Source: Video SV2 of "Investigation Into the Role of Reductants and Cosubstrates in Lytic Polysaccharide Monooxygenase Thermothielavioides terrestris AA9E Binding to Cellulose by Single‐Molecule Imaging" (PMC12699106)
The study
The authors label the fungal enzyme TtAA9E (Thermothielavioides terrestris) with the dye Cy5 and image single molecules by TIRF microscopy on purified algal cellulose fibrils (Cladophora aegagropila) settled on a BSA-passivated coverslip. They vary oxygen-scavenging buffer, pH, reductant and copper. No living cells are present.

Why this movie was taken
It is the second of three sequential recordings of one field: buffer only, then 1 mM gallic acid added (this movie), then ascorbic acid added. The buffer is glucose oxidase/catalase (GODCAT) with Trolox, pH 5; enzyme is at 50-100 pM. Single grey channel: bright signal is Cy5 on the enzyme; the cellulose is not labelled. Laser light covers only a roughly circular area. Acquired at 1 frame per second, 507 frames; many neighbouring frames in this compressed file may be repeats. The paper gives the field as 31.8 × 31.8 µm; no scale bar or clock is printed.

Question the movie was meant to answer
Where and how much does labelled enzyme appear in the field with gallic acid present, and does this change over time?

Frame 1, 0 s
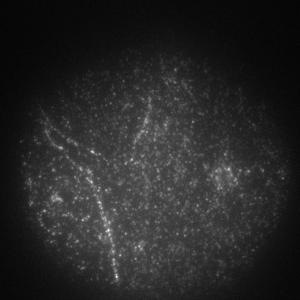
The system is a copper enzyme meeting a crystalline solid. TtAA9E, a fungal LPMO, holds one copper ion on a flat face that sits against cellulose. In LPMOs generally, a reductant converts Cu(II) to Cu(I); in a related fungal LPMO, ascorbate reduction raised both affinity and binding capacity for cellulose (PMC5798298). The reduced enzyme then uses H2O2, or O2 more slowly, to oxidise and break the glucan chain. Gallic acid is the electron donor here, while GODCAT depletes O2 and its catalase limits H2O2, so reduction may be favoured over cleavage. The recording tests whether reductant changes how much enzyme is held on cellulose, and where. Cy5 reports enzyme presence, not chain cutting.

Enzyme is already on the surface at the start. It decorates what are almost certainly fibrils: a beaded line about 20 µm long, a second strand meeting it near one end, and a shorter, fainter track nearby, which may be a continuation of the second strand across a sparsely occupied stretch. The beading suggests separate molecules or small clusters along each fibril, with uneven occupancy. Many more spots lie between the tracks, where enzyme may be stuck to imperfectly passivated glass or bound to short, unseen cellulose pieces; denser patches could be tangled fibrils or aggregates. One frame cannot separate stable binding from rapid exchange, but much of this binding did not need gallic acid: the buffer-only recording of the same field ends with the same tracks decorated.

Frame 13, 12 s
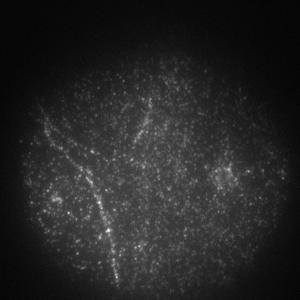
The enzyme population on the cellulose holds roughly steady over these 12 s, but its individual members do not. The same fibrils stay decorated and in place, while single positions along them gain or lose Cy5. One spot in the lower half of the long fibril becomes markedly brighter by about 6 s and stays so. The spot at that fibril's far end dims, and the second strand becomes fainter, including its brightest spot by 12 s. Away from the tracks, a spot between the fibril and the nearby dense patch appears by 2 s and persists.

Spots that appear fit TtAA9E arriving from solution, and losses fit release. Bleaching could also remove signal, and Cy5 returning from a dark state could mimic arrival, though Trolox should limit this. Many spots keep their positions for the full 12 s, suggesting that part of the population is held for at least that long. I see no clear sliding along fibrils and no general gain attributable to gallic acid.

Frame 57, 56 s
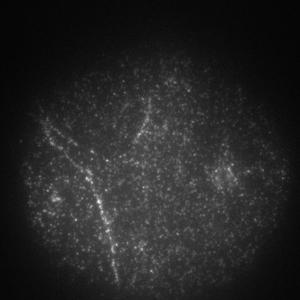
The TtAA9E population stays close to steady while some of its occupants change, with no clear net gain or loss in gallic acid by 56 s. The spot in the long fibril's lower half that brightened earlier stays bright to about 27 s, weakens by 34 s and is much dimmer by 41 s. The loss is about the brightness of one isolated off-track spot, so release or bleaching of one or two molecules could explain it. A spot higher on the fibril persists throughout, and the stretch between them looks more filled by 49-56 s. The second strand keeps its decoration and gains a spot just beyond its brightest one by 41 s, still lit at 56 s, but the brightest spot itself stays dimmer than at the start.

Beside the fibril, one position is lit at 19 s, dim at 27 s, lit again by 34-41 s and faint by 49 s. Cy5 blinking or successive enzymes using one favoured site could explain this. Filling along the fibril fits solution enzyme replacing losses, although at 50-100 pM the available cellulose sites may well outnumber the enzyme.

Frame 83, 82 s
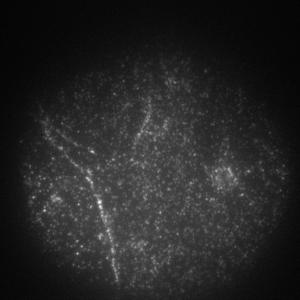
TtAA9E stays distributed along the same fibrils while individual positions keep turning over, and gallic acid still brings no clear net gain or loss by 82 s. The bright site midway along the long fibril holds its place throughout. Lower down, one position peaks at 73 s and then weakens. The spot at the second strand's end fades at 65 s, is stronger again at 69-73 s, dips at 78 s and recovers by 82 s.

That repeated recovery fits Cy5 blinking, or different molecules visiting the many cellulose sites packed within one optical spot. Away from the tracks, one spot near the dense patch flashes at 65 s, is weak a few seconds later and is lit again from 76 to 82 s in the same place, which again fits blinking or repeat binding better than one brief visit. A small cluster beside the fibril's lower half, occupied since the start, dips at about 65 s and is bright again by 69-72 s. A long-held group can thus flicker without being lost.

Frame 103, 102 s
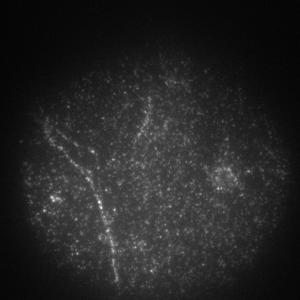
TtAA9E keeps exchanging at individual positions while its distribution over the fibrils holds, so about 100 s in gallic acid has still produced no clear net gain or loss. The bright site midway along the long fibril remains occupied throughout. A spot beside the fibril's lower half is lit by 89 s and still there at 102 s. It sits at the position that was already lit around 19, 34-41 and 73 s, so Cy5 blinking or repeat binding at one site fits better than a single new arrival. An isolated spot in the lower off-fibril area is present at 82 and 85 s but gone by 89 s, through release, bleaching or a dark dye.

The small dense patch nearby gains a brighter focus by 89 s that lasts to 102 s, while the larger ring-like patch across the field loses a bright spot on one edge after about 94 s. Local occupancy therefore shifts in both directions. That ring may be looped or tangled cellulose, but unlabelled substrate leaves this open. The second strand's end spot dims again, then recovers by 99 s, so blinking or reoccupation of that site still fits.

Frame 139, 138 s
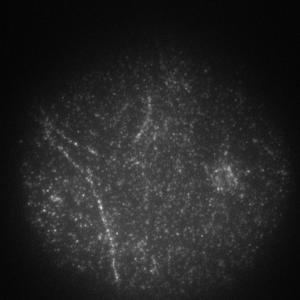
TtAA9E continues to turn over on the same cellulose tracks, with no clear net gain or loss by 138 s in gallic acid. The long fibril stays decorated along its length and its bright midway site stays occupied, though it is weaker at the end. On the second strand, the end spot is strong to about 126 s, then fades into a short streak, while a site nearer the junction brightens abruptly at about 136 s. This looks like occupancy shifting between separate sites; nothing shows one enzyme sliding.

The spot beside the fibril's lower half is lost by 108 s, flashes back in the same place at 120 s for a second or two and is gone by 126 s. A flash this short at an established site fits Cy5 blinking or repeat binding there.

The small dense patch loses its bright focus after about 116 s but keeps diffuse signal, so other molecules there remain. The ring-like patch now shows short streaks within it, modestly favouring tangled fibrils.

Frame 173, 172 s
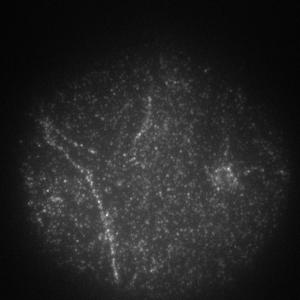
TtAA9E keeps exchanging at individual positions on a stable set of fibrils, and gallic acid has produced no clear net gain or loss by 172 s. The long fibril's midway site remains occupied. Lower down, one position peaks at 149 s and fades by about 164 s, while a new bright spot at the fibril's flank is lit from about 168 s to the end, too recent to tell arrival from a blinking dye. The second strand's end streak regains a strong focus by 147-149 s and is only slightly weaker at 172 s, so its fade before 138 s was again reversible. The site nearer the junction stays bright to about 170 s.

Beside the midway stretch, a pair of spots at 161 s is reduced to one at 166 s and none at 172 s. One of them is lit for only about 7 s, consistent with a short stay or blinking. By 172 s, the shorter track's lower end looks longer and a short streak shows near the long fibril's far end. More enzyme has probably lit existing cellulose there; growth of the fibril itself is not expected.

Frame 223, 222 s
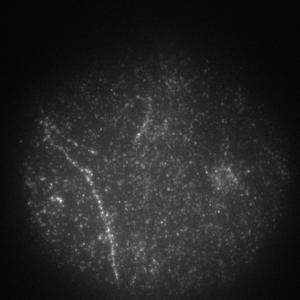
TtAA9E keeps exchanging on the same fibrils, with no clear net gain or loss after 222 s in gallic acid. The bright spot on the long fibril's flank at 172 s is already gone by 180 s, so it was a stay of several seconds or a blink. Lower on that fibril, one position is strongest at 189-197 s and then weakens, while the bend remains occupied.

Beyond the second strand's end, one site is bright for about 4 s around 180 s, dims, then lights again in the same place for about 4 s around 213 s and is gone by 222 s. Return after a gap of about 30 s could be repeat binding at a favoured site or a long Cy5 dark state. The site lies between the second strand and the shorter track, so it may mark a sparsely occupied stretch of fibril joining them.

The small dense patch flares into a curved bright focus for a few seconds around 220-222 s. Brief arrival of enzyme or recovery of dark dyes would both fit. The ring-like patch becomes slightly less defined. The shorter track's extension at 172 s is lost by 180 s, consistent with transient occupancy, not growth.

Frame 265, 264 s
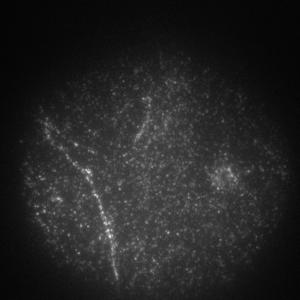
TtAA9E keeps redistributing over an unchanged set of fibrils, and there is still no clear net gain or loss by 264 s in gallic acid. On the second strand, a site partway along becomes strong at 236 s and remains bright, only slightly weaker by 264 s, while the end focus fades from its 229 s level into a faint streak. The dominant site on this strand has therefore changed. The two sites change separately, which fits independent binding and release, or dye blinking, better than one enzyme sliding between them.

The small dense patch loses its flare by 229 s but keeps diffuse signal and flickers again, so brief visits and changing brightness of Cy5 already there are both possible.

On the long fibril, the bend stays occupied and a lower position is strong at 264 s, whereas the small cluster on its flank dims without vanishing. The ring-like patch again shows a darker centre, so its earlier blurring was reversible and does not indicate cellulose breakdown.

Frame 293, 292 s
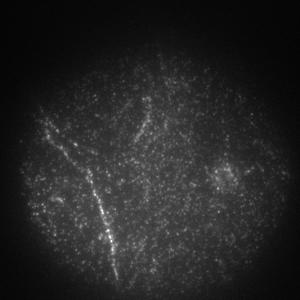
TtAA9E shifts its occupancy along the long fibril without clearly changing its overall amount, so nearly 5 min in gallic acid still shows no clear net gain or loss. The bend, bright at 264 s, weakens over the interval and is only modestly lit by 292 s, while the stretch below it becomes a brighter, more continuous row of foci at 292 s. Separate release and binding events, with some bleaching or blinking, explain this more simply than enzyme sliding down from the bend.

On the second strand, the site partway along peaks at 269 s and stays lit to 292 s, whereas the end streak gains a focus only around 287 s. Longer-held enzyme and briefer visitors probably share this strand, although rapid replacement at one site would look the same. The cluster on the long fibril's lower flank stays faint and flickering through the interval, so its earlier dimming has not yet clearly reversed. The ring-like patch keeps its outline, with no sign of cellulose loss.

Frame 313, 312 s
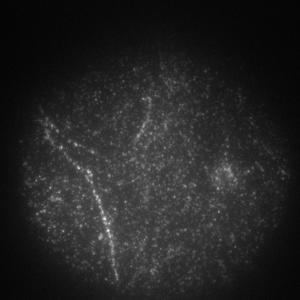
TtAA9E again shifts its occupancy along the long fibril, with no clear net gain or loss by 312 s in gallic acid. The brightest foci in the lower stretch at 292 s weaken, leaving a more even row of spots by 312 s. Meanwhile the bend recovers, and a site just above it stands out by 309-312 s. Its earlier dimming was therefore reversible, arguing against permanent loss of binding sites there.

The second strand's partway site stays lit throughout, extending a run that began at 236 s to about 76 s, and the end focus strengthens at 312 s. The long fibril's lower-flank cluster regains brightness from about 294 s. These could be long-held enzymes or sites refilled quickly. By contrast, a group of spots near the small dense patch is bright only at 299 s, and at least one of them lasts a single second, which fits a very brief visit or Cy5 blinking. Stays of seconds and of a minute or more thus coexist, but gallic acid's effect on either remains unresolved within this recording.

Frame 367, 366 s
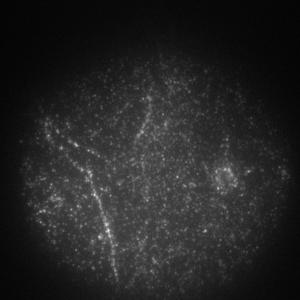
TtAA9E thins out on the long fibril's upper arm while staying dense lower down, so the balance along this fibril shifts without a clear field-wide gain or loss by 366 s. The outer part of the arm loses signal from about 310 s and is patchy by 348 s, whereas the stretch nearest the bend stays occupied. The bend itself is strong at 339 s but weaker by 357 s. A bright lower site switches on at 312 s, stays to about 352 s and drops out, a 40 s stay that fits one or a few molecules. Release or bleaching that outpaces rebinding could explain the thinning. A uniform loss of focus or illumination fits less well, because the nearby second strand dims at its end focus by 339 s and then shows a fuller row of spots by 366 s.

The cluster on the lower flank persists and brightens at 357 s. From about 340 to 353 s a faint row of spots appears as an arc leading off the long fibril below the bend, and it holds to 366 s. Enzyme may be lighting a thin side fibril, or several nearby sites may have filled by chance. The ring-like patch keeps its outline and dark centre, favouring looped cellulose over a loose aggregate.

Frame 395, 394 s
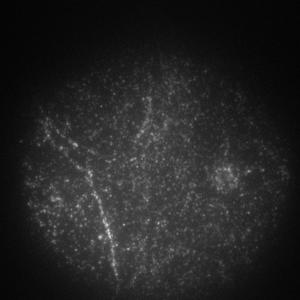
TtAA9E remains thin along the outer part of the long fibril's upper arm, which has not refilled by 394 s, while gallic acid still brings no clear net gain or loss over the field. Only the stretch nearest the bend stays occupied: a focus just above the bend is bright at 375 s and weaker afterwards, and a sparse row of spots lies there to the end. The lack of recovery may mean slow rebinding after release, or bleaching of long-held enzyme; it does not show loss of cellulose. Lower down, one site peaks at 371-375 s and then fades into its neighbours, while the flank cluster holds throughout.

The second strand's brightest site stays lit for the whole interval, whereas its far end loses its separate foci by about 388 s, shows a streak at 389 s and is faint by 394 s. Held or rapidly refilled sites thus still sit beside briefly occupied ones, with Cy5 blinking possible at either. The small dense patch briefly resolves into a ring with a bright focus at 380 s, then turns diffuse. The faint arc joining the long fibril's flank stays lit and is clear at 394 s. It may be a thin side fibril, but its spots could also be a chance alignment.

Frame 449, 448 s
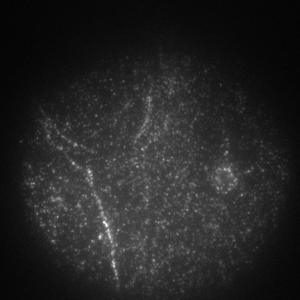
TtAA9E keeps redistributing over the same fibrils, with no clear field-wide gain or loss by 448 s in gallic acid. On the long fibril, a site just below the bend is bright from about 409 to 430 s, then weakens as a position well below it strengthens at 439-448 s. The stretch between them shows no travelling spot, so separate release and binding, or Cy5 blinking, fits better than sliding. The upper arm gains a distinct focus near the bend from about 438 s, so that stretch still binds enzyme. Farther out the arm recovers briefly at 420-439 s and is sparse again by 448 s.

The flank cluster persists, with peaks near 439 and 448 s. The second strand's brightest site also stays lit but is weaker at the end, consistent with slow loss or incomplete refilling.

The faint arc on the long fibril's flank stays lit overall while its individual spots come and go. Persistence of the row makes chance alignment less likely, though it does not prove a side fibril. The shorter track looks more continuous by 439-448 s, and the ring-like patch keeps its outline, giving no sign of cellulose loss.

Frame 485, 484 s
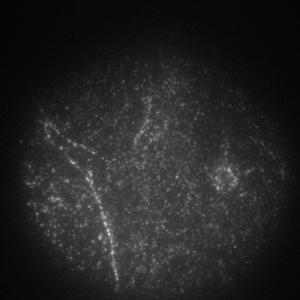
TtAA9E evens out along the long fibril, and there is still no clear field-wide gain or loss by 484 s in gallic acid. The strong lower site of 448-454 s weakens by 460 s, leaving a row of more similar foci. On the upper arm, the focus near the bend stays bright from 448 to 484 s and spots gather around it, but the outer part that thinned before about 350 s remains sparse. Recovery on this arm is therefore local, and nothing yet shows whether the outer stretch has lost enzyme to slow exchange or to bleaching.

The second strand's far end shows a spot at 460 s, loses it at 466 s and forms a row of spots by 484 s, while its formerly dominant site now resembles its neighbours. The flank cluster weakens after 460 s but is not lost, as expected if a few of several molecules leave, bleach or go dark. The shorter track keeps its lower part while its upper part fades. The ring-like patch looks a little more filled at 472-478 s, then regains a clearer dark centre by 484 s, again consistent with changing occupancy on persistent substrate rather than cellulose breakdown.

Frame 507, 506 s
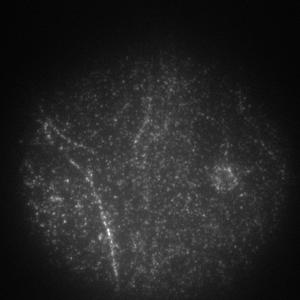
TtAA9E ends the gallic acid recording much as it began, on the same fibrils with no clear field-wide gain or loss by 506 s. On the long fibril, one lower site flickers between strong and ordinary every few seconds, as blinking or quick reoccupation would, and is dominant at 506 s, while the upper arm's focus ends as a short streak and the outer arm stays sparse. The second strand's end focus is strongest at about 490 s and faint by 502 s. Beside the long fibril, a spot lights by 493 s and is still there, a little dimmer, at 506 s, a stay of at least 13 s.

Decoration is steady over 506 s for two reasons that cannot be fully separated here: many positions hold their enzyme or are refilled in place, and elsewhere arrivals roughly balance release and bleaching. Slow bleaching of long-held enzyme may contribute to the small losses. The ring-like patch keeps its outline, but chain cleavage without fragment loss would go unseen in unlabelled cellulose. The buffer-only recording of this field shows similar fibril contrast over the surrounding surface, so gallic acid had probably not raised binding before this movie began.

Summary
TtAA9E binds crystalline cellulose through a flat face carrying one copper ion. In LPMOs generally, a reductant converts Cu(II) to Cu(I), which can strengthen binding (shown with ascorbate in PMC5798298), and the reduced enzyme needs H2O2 or O2 to cut. GODCAT keeps both low, so here binding is easier to follow than catalysis, and Cy5 reports only enzyme presence.

Enzyme already decorated the presumed fibrils at 0 s, with many more spots between them. The same tracks were still marked at 506 s. Much of the pattern was long-lived: about two thirds of the bright spots off the tracks were lit at the same place 160 s later, against about 2% expected by chance, so they were held or refilled in place. Other positions changed within seconds to tens of seconds. The long fibril's bend was strong at 264 s, weaker by 292 s and recovered by 312 s. Its upper arm thinned from about 310 to 350 s; only the part near the bend recovered, and the outer part stayed sparse to the end. The second strand's end focus dominated for about 4 min with dips, then gave way from 236 s to a site partway along. Arrival probably roughly balances release and bleaching, although Cy5 blinking must contribute to some changes. I saw no clear sliding, fibril growth or cellulose loss.

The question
Labelled enzyme is most concentrated along the long fibril, with less on the second strand and shorter track, and in a ring-like and a smaller dense patch. Many dispersed spots lie off the visible tracks. Field signal falls by only about 4-5%, mostly within the first 100 s, and the long fibril stays 1.6-1.7 times as bright as its surroundings throughout. The small dense patch and the outer upper arm lose signal, while the flank cluster and an arc beside the long fibril gain some.

The buffer-only recording of the same field gives the same ratio, about 1.6-1.7, after enzyme had accumulated on and off the fibrils alike. In the ascorbic acid recording it is 2.6, and the same fibrils are lit almost continuously. So 1 mM gallic acid gave no detectable fibril enrichment over buffer, in contrast to ascorbic acid. Absolute brightness cannot be compared safely between files, and ascorbic acid came last, so order and time could contribute. In a related LPMO, gallic acid also changed the enzyme least of the reductants tested, judged by thermal stability (PMC5798298), so incomplete copper reduction is one possible reason.

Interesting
1. Certain positions light up repeatedly, including one beside the long fibril whose four bright periods within about 2 min fall within roughly 40 nm of each other. I am fairly sure of the recurrence, unsure whether it is blinking or a favoured site. Surface-fixed Cy5-enzyme to measure blinking, and AFM of the same fibrils, would test this.

2. The ring-like patch, about 2 µm across, keeps a rim brighter than its centre throughout. In the ascorbic acid recording it is a sharp ring with filaments radiating from it, and the second strand joins the shorter track as one fibril. Looped cellulose is now likely for the ring. Gaps here therefore mark sparse occupancy, not missing cellulose. A cellulose stain would confirm this.

3. Stays of seconds coexist with occupancy lasting minutes. A lower site on the long fibril switched on at 312 s and off at about 352 s. This could reflect different binding states or sites, or rapid refilling. Confidence is moderate for the range of times and low for the cause. Dwell times at several laser powers and enzyme concentrations, with copper-free enzyme and cellulose-free surfaces as controls, would separate these.

